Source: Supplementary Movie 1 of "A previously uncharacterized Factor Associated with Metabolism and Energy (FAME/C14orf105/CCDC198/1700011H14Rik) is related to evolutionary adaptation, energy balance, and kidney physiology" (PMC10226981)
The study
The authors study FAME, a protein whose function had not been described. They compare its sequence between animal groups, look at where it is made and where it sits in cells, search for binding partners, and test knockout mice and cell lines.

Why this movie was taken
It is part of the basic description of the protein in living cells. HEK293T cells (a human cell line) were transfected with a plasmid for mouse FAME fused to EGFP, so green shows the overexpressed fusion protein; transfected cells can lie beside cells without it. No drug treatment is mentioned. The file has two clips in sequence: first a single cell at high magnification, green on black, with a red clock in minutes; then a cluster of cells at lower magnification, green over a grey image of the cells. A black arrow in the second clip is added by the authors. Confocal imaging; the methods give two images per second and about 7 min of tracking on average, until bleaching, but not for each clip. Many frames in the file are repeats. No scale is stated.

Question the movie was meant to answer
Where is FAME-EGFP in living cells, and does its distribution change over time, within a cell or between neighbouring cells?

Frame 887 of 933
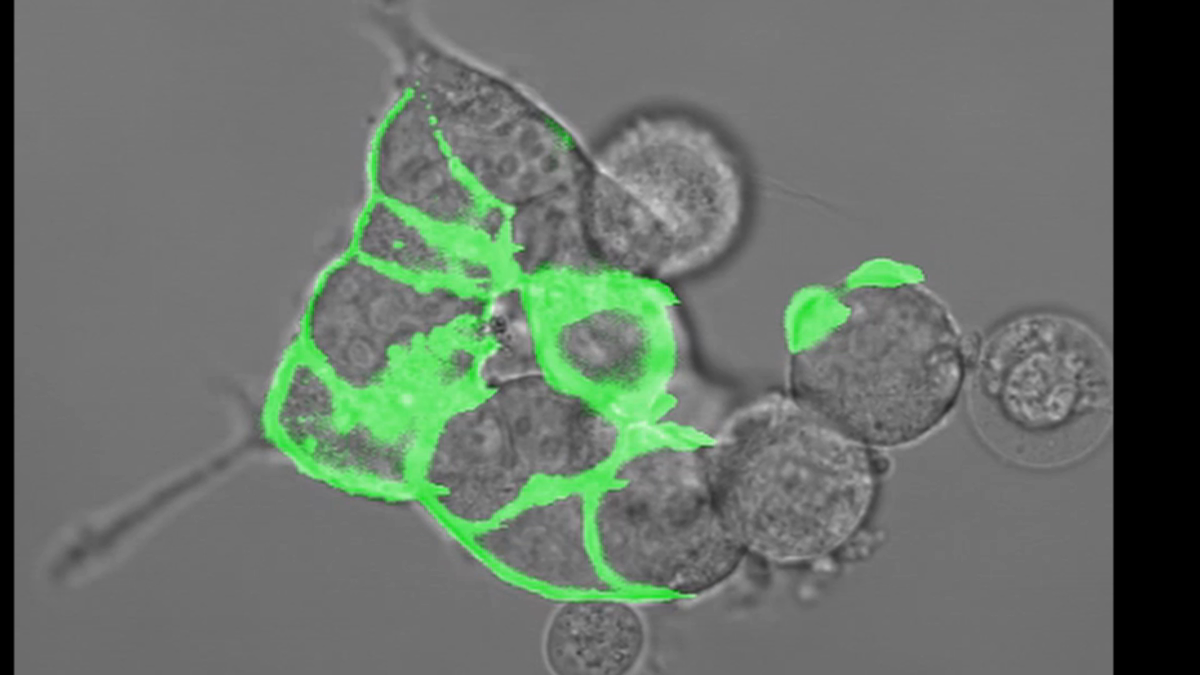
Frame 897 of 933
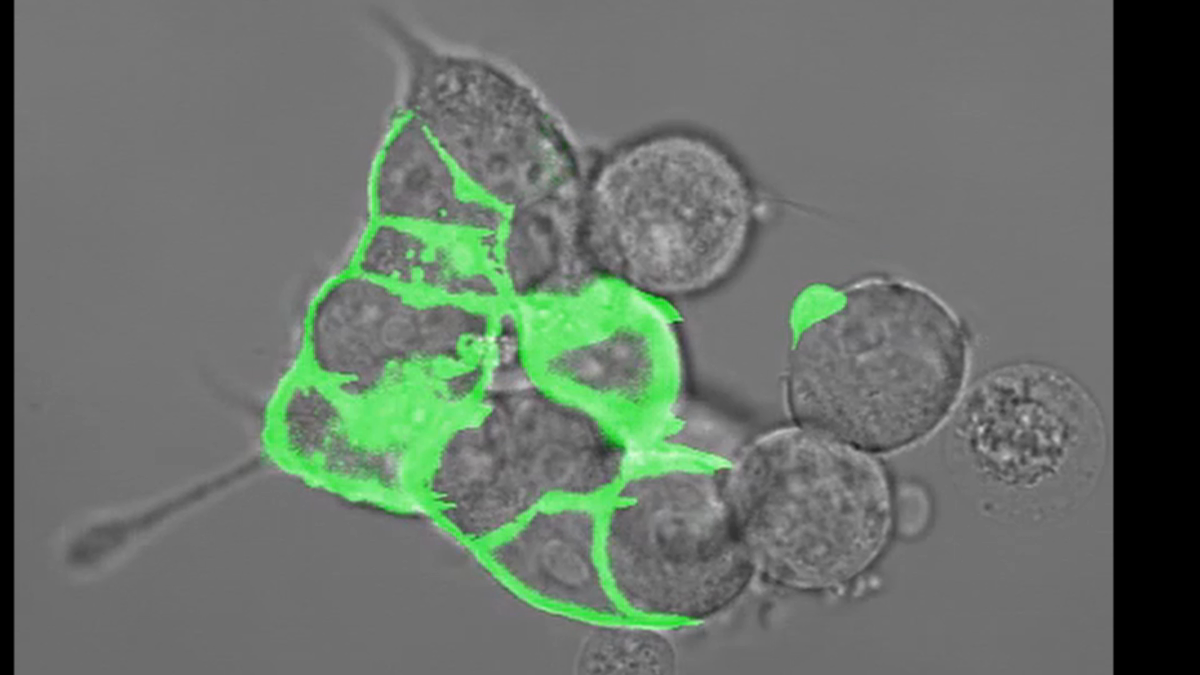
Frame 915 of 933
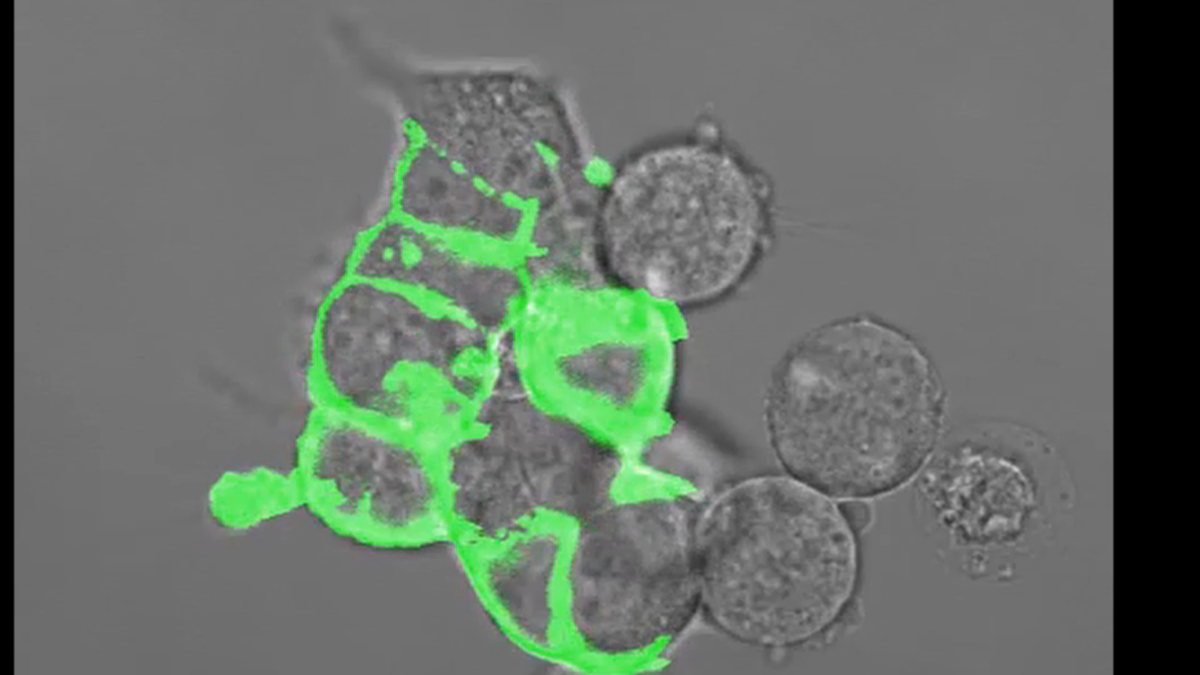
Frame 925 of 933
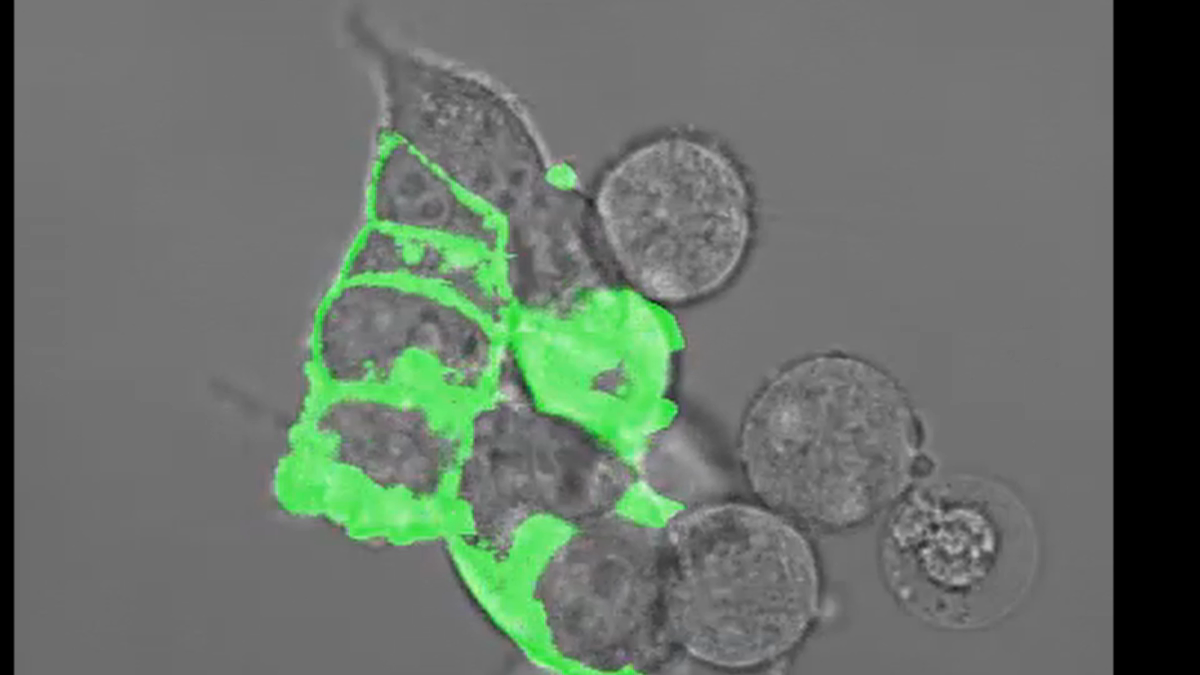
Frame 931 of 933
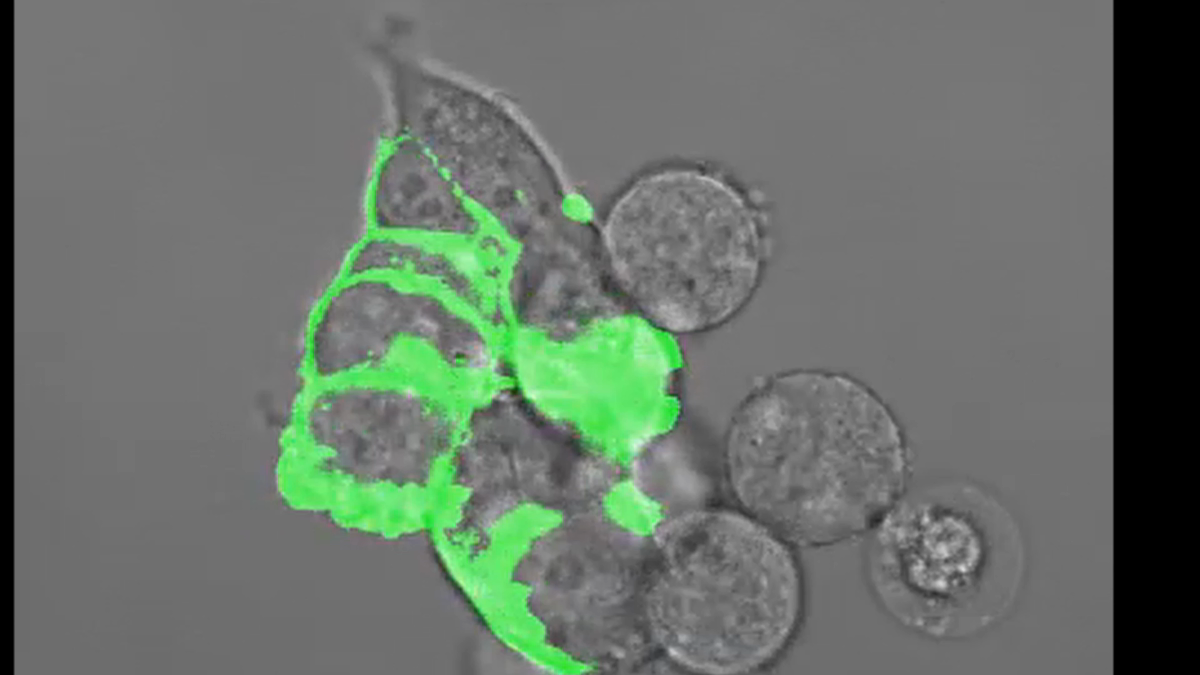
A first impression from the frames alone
The candidate transferred patch disappears within a few displayed steps. Seen: one bright patch with a pointed tail remains at 897, only a sliver at 905 and none at 915. No equally large labelled fragment appears in the medium or inside the cell. Inference: shedding, cell rotation, spreading below the display threshold, or internalisation with acid quenching are all possible. Fast loss would be unexpected for lipid or protein fully merged into the cell membrane unless it spread evenly, so it bears directly on whether membrane was shared or merely stuck on.

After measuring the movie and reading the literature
Green patch leaves view, perhaps not the cell
On one unlabelled cell in one clip, a piece of green-labelled membrane drops out of the movie in about four picture steps, but the paper's own still of about the same time shows green on a part of that cell where the movie shows none, so it is untested whether the cell lost it.

What decides this case is missing: there is no z-stack, so on this single cell (1 cell, 1 clip) leaving the picture cannot be told from leaving the cell.

The observation holds. Two lobes of FAME-EGFP label shrink from 4739 px (887) through 4490 (891), 1870 (897) and 242 (901) to zero at 907. Each image is repeated in the file, so these are four distinct steps. The donor cluster grows brighter over them, so neither bleaching nor a display change explains the loss.

The lobes vanish one at a time while the remainder stays nearly as bright (90th percentile 144 to 131) with a sharp border; no green rim spreads and no green spots appear inside. That speaks against dilution and uptake, though the opaque overlay would hide weak label. Earlier, the flap stands out from the cell and ends in a thin fibre. I infer a torn piece of donor membrane held outside; this is untested. Published work fits: HEK293T-HEK293T tubular contacts are closed-ended, and myristoylated GFP proteins can move from HEK cells on membrane fragments.

Whether this cell lost the flap is open. Supplementary Fig. 4e shows the same cluster in another plane, a projection or a more sensitive display. In its '20 sec' panel green runs down the right side of the cell; the movie at about that time shows no green there. The match is by eye. Absence from the movie is thus not absence from the cell. After the loss, a lasting transmitted-light spot lies beside the last patch position. A never-green neighbour lacks one (z 2.1-3.2 against 4.2-5.2), but the upper recipient has an equally strong spot away from its former slivers, so the spot is weak support. Rolling out of section stays my first choice, about 45%.

Against it, the '30 sec' panel shows no green on either recipient, though it is unclear whether it covers full depth, and the cell's radius did not change. True shedding is the main rival, about 33%; no free fragment was seen. The upper recipient also loses small slivers, but while defocusing, so it does not count as a repeat.

The bare end state is in print, with arrows, and neither text nor legend mentions the loss. The panel times look like a count of images, so no rate can be given (inference). The first reader listed the alternatives fairly, but 'fast loss' cannot be claimed, and the loss cannot by itself decide between sharing and sticking.

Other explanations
1. Shedding or detachment of a stuck fragment, about 33%. For: flap stood proud of the outline with a thin fibre at 843-863; rounding cells, a dead cell drifting in, ruffled rim at 907; '30 sec' panel lacks green. Against: no free fragment seen (0 found), though one could float off between steps. Untested: needs z-stack.
2. Dilution by spreading, about 9%. For: the opaque display would hide a dilute label. Against: sharp edges, bright core, no rim signal. Untested: needs raw intensities.
3. Internalisation with or without acid quenching, about 5%. Against: no green puncta inside; myristoylated tag would face donor cytosol (inference). Untested: needs an acid-stable tag.
4. Display or bleaching alone, about 4%. Against: cluster signal rises.
5. Withdrawal by a donor, about 4%. Against: no donor contact visible at 887-907 in this plane.

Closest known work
Nearest: PMC10226981 (opened), the same event; it prints the patch-free end state without comment. What is left as new is only the measured, lobe-by-lobe course and the mismatch between movie and figure.
PMC2806835 (opened, passages): transfected HEK cells give plasma-membrane proteins, including myristoylated Fyn- and Hck-GFP, to T and B cells by trogocytosis. Same: lipid-anchored GFP on membrane pieces. Differs: immune recipients, antibody-redirected; passages read do not follow patch loss.
PMC7956485 (opened, passages): review; molecules moved by trogocytosis have a limited lifetime on the acceptor surface. Same: transience. Differs: general review, no HEK-to-HEK case found.
PMC10112890 (opened, passages): HEK293T-HEK293T tubular contacts closed-ended (0 open of 120). Same cell type; argues for contact without fusion. Differs: does not follow membrane patches.
PMC4536488 (opened, passages): contact-dependent transfer of DiD-labelled material, live. Differs: dye in vesicle-like structures taken up by acceptors.
PMC11031382 (abstract only): nanoprotrusions deposit membrane patches on T cells.

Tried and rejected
First circle fits locked on to interior texture; replaced by a check. Global bleaching and display change rejected by the cluster control. Repeated frames checked. Whole-cell defocus not supported by stable radius. Spot-as-hidden-flap tested on two cells: passed in the never-green cell, not specific in the upper cell, so demoted to weak evidence. Second recipient not used as a repeat because it defocuses. Figure pixels unavailable to scripts, so the figure-to-movie match is by eye. Searches found no HEK-to-HEK report of patch loss.

